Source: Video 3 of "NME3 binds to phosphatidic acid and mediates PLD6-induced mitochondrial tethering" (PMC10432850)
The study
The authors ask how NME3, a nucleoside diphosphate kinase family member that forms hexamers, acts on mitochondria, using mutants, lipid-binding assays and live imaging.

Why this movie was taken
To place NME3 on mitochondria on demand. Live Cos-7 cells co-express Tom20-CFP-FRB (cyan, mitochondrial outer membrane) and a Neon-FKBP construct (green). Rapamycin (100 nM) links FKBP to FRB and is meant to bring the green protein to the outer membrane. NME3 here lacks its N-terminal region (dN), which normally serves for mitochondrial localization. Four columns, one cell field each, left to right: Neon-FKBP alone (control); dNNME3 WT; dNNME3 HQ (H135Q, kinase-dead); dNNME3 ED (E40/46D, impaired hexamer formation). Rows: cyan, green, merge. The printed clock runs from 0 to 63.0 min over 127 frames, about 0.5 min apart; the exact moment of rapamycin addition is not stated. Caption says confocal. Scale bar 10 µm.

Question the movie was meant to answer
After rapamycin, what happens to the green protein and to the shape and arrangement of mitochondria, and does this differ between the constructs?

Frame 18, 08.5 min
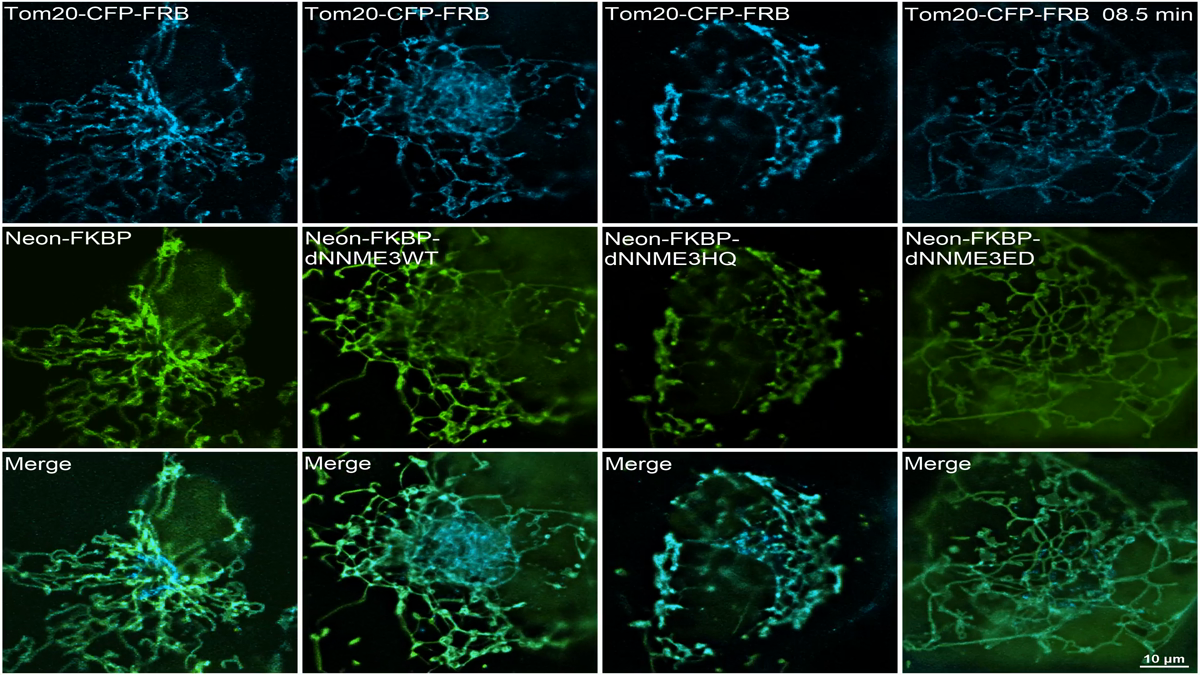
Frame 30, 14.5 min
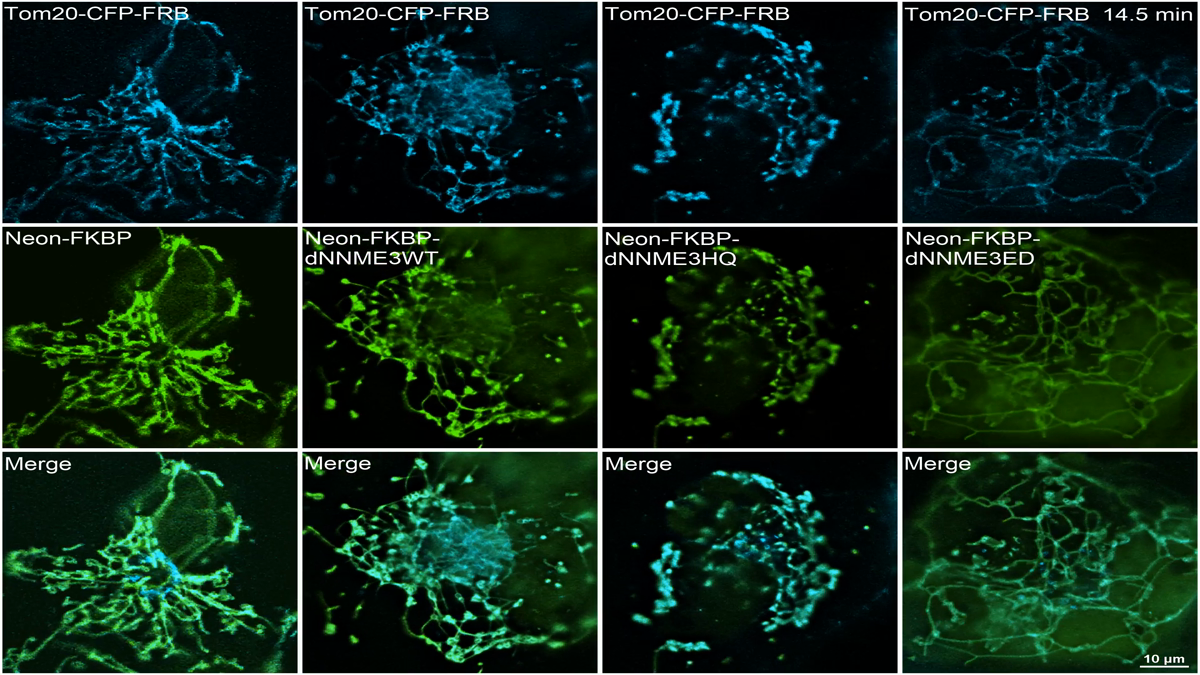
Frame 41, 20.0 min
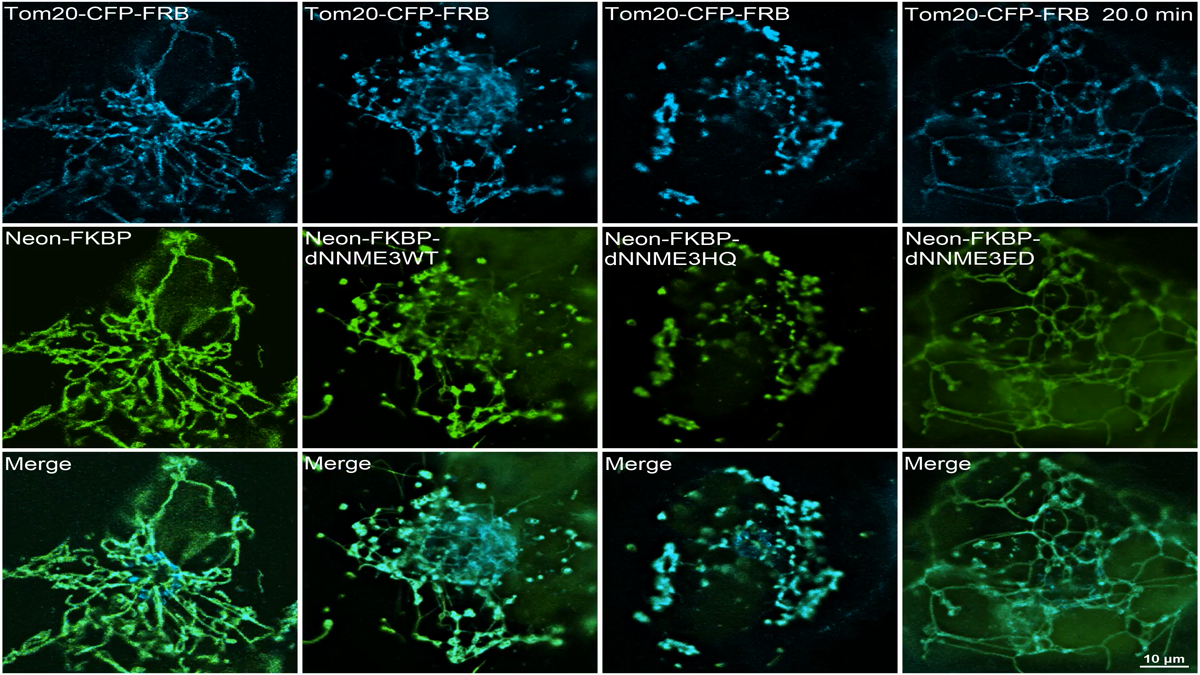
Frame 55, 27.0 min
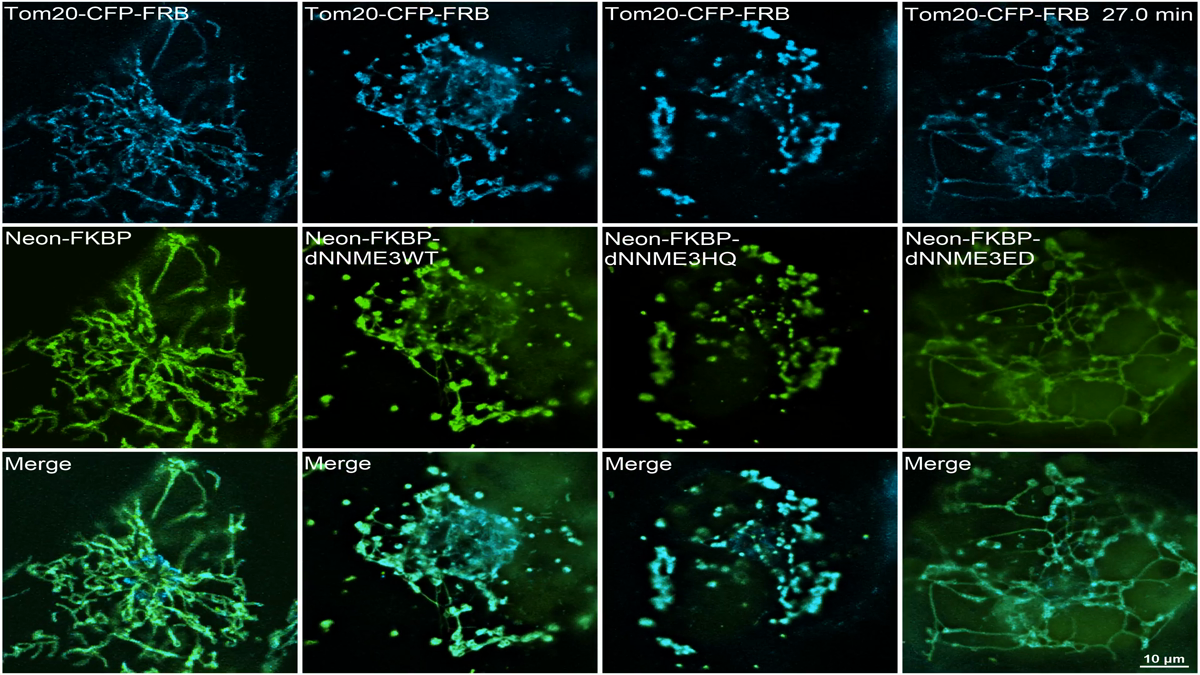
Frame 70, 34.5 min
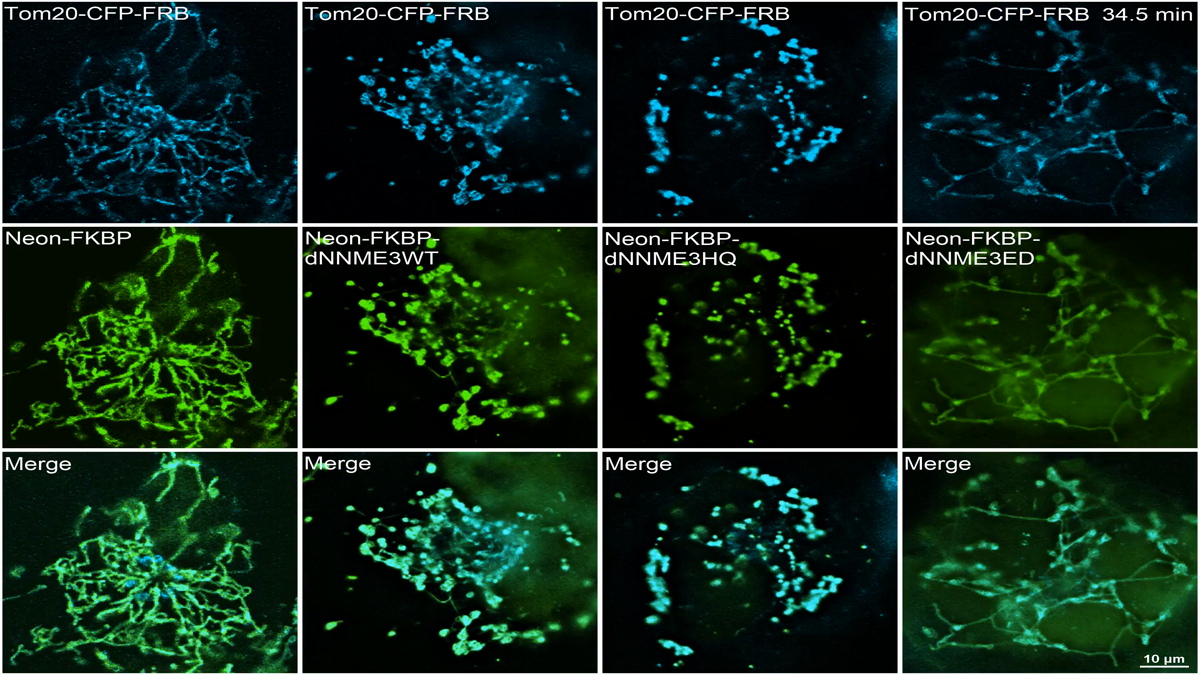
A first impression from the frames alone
The hexamer-impaired ED protein delays mitochondrial compaction but does not prevent it. Seen: ED tubules carry Neon by about 2-3 min but stay a slender mesh at 8.5 min, when WT and HQ are already knotted. From about 14.5 min loops disappear and nodes thicken. By the end ED holds still, beaded nodes. Inference: the process may depend on the dose or valence of NME3 rather than being all-or-none. Residual hexamers or trimers could still link membranes slowly, or lower density on the membrane could slow normal linking. An end-point image at 10 min and one at 60 min would give opposite verdicts on this mutant. Focus blur in the upper nodes and one cell per construct limit the claim.

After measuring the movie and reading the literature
Hexamer-weakened NME3 still clumps mitochondria, only later
In the single filmed cell (1 of 1), an NME3 mutant with weakened hexamer assembly also turned most of the mitochondrial network into thick, nearly still lumps, roughly 15-25 minutes later than the normal and kinase-dead proteins did in their own single cells; the cause of the delay is untested.

What is missing comes first. There is one ED cell, and no other movie opened repeats the assay (0 of 2). Repeat cells, expression-matched cells, the assembly state of ED and an untreated ED cell are all needed to assign a cause, and none is available.

NME3 forms hexamers, and the paper uses this movie to argue that hexamers tether mitochondria. Its text says ED 'did not cause such fast and prominent' clustering, and the figure stops at 13.5 min. The movie runs to 63.

The late change is seen. Green protein reaches ED mitochondria by 2-3 min, but tubules stay slender at 8.5 min, form an open honeycomb at 14-27 min and end as beaded lumps. By cyan, 0 of 11 tiles of the ED cell have thickened at 8-10 min, 5 of 11 at 18-22, and 10 of 11 by the end. WT and HQ reach 8 of 10 each at 18-22 min. At the stricter threshold the end counts are ED 9/11, WT 9/9, HQ 8/9, control 0/11. ED crosses a blob fraction of 0.3 at 30.5 min, WT at 14.5, HQ at 7.5.

Several measures qualify this. In green, the control cell also rises, to 0.37. ED's lower, sharper half reaches only 0.38. Motion falls in ED about as early as in WT, and network length is clearly delayed by only one of three segmentations. Thickening is the delayed step. HQ started thicker. The first reader's 10-versus-60-min contrast holds for this cell.

Why is inference. The constructs lack the lipid-binding N-terminus and are held through FKBP, so any oligomer could bridge several anchors. E40/46D weakens contact between trimers, leaving multivalent forms possible, and full-length ED shows intermediate contact enrichment. An unrelated oligomer on Tom20 also aggregates Cos-7 mitochondria. Against this, ED fails to cluster liposomes or tether isolated mitochondria, and gives no significant steady clustering.

Slow recruitment is disfavoured: loading plateaus by 3 min. Excess protein is not excluded. ED keeps more cytosolic Neon than WT or HQ, but WT keeps some regionally and still compacts, and the cyan drop is nearly as large in HQ, so my earlier FRET argument is withdrawn. A failing ED cell is not excluded either.

Slower action is already in print. What remains new is that this one cell compacts later, a modest, ordinary result that warns against reading the 13.5-min image as an endpoint.

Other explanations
1. Protein excess filling anchors singly (hook effect) sets the delay: about 0.25, lowered after the recheck. For: in fixed cytosol pixels ED Neon goes 44 to 30, HQ 27 to 1, WT 35 to 3; ED loading plateaus at once. Against: the WT right half also keeps Neon (37 to 25 at 20 min, 17 at the end) yet WT compacts; the cyan drop on Neon arrival does not order the cells as predicted (median of tiles: ED 0.49, HQ 0.43, WT 0.37, control 0.23; HQ has no excess but nearly the largest drop), so it is not evidence of saturated anchors. ED out-of-focus background is not separable from free protein.
2. ED cell declining for unrelated reasons (light, drug, health): about 0.2. For: n = 1, late, motion lost, no untreated ED cell. Against: the control cell under the same drug and duration keeps tubules and motion; this is one cell.
3. Focus drift alone: about 0.05. Against: the lower half thickens too (0.38 end) and loops are lost. Focus contributes to the upper nodes.
4. Slow recruitment: about 0.05. Against: plateau by 3 min. Absolute density is not comparable across columns, so low density is not tested.
5. Cell-to-cell differences in starting network: may contribute to the apparent size of the delay, not separable at n = 1.

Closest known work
Nearest: PMC10432850 (opened; source), same ED cell, less fast clustering, figure ends at 13.5'. Left as new: that this cell compacts by 30-60 min.
PMC11743975 (opened by passage; Opto-MitoA): oligomerizing CRY2clust on a Tom20 anchor aggregates Cos-7 mitochondria over 60 min; anchor-only cells rarely change. Same principle of oligomer recruited to Tom20; differs in light control, no NME3, no weakened-assembly mutant.
PMC10938004 (opened by passage): E40/46D weakens the trimer-trimer interface; ED still restores hypoxia mitophagy. No clustering kinetics.
PMC11318672 (opened by passage): rapamycin-locked REEP5-MFN1/2, mitochondrial hyperfusion via ER.
PMC8658066 (opened by passage): NME review; no ED kinetics found.
The original ED characterisation (Chen et al. 2019) was not in the open collection.

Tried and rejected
Cyan drop as FRET evidence for saturated anchors in ED: withdrawn, because HQ drops nearly as much. 'Order of cytosol clearance matches order of compaction': withdrawn as evidence, because WT clearance is uneven. Control 'never thickens': narrowed to cyan, since green crosses 0.3. Focus-only and slow-recruitment readings: not favoured. Skeleton length as delay measure: segmentation-dependent. Loop count and 90th-percentile width: noisy. Raw frame correlation replaced by chance-corrected skeleton retention. Tile-matching motion script returned nothing.

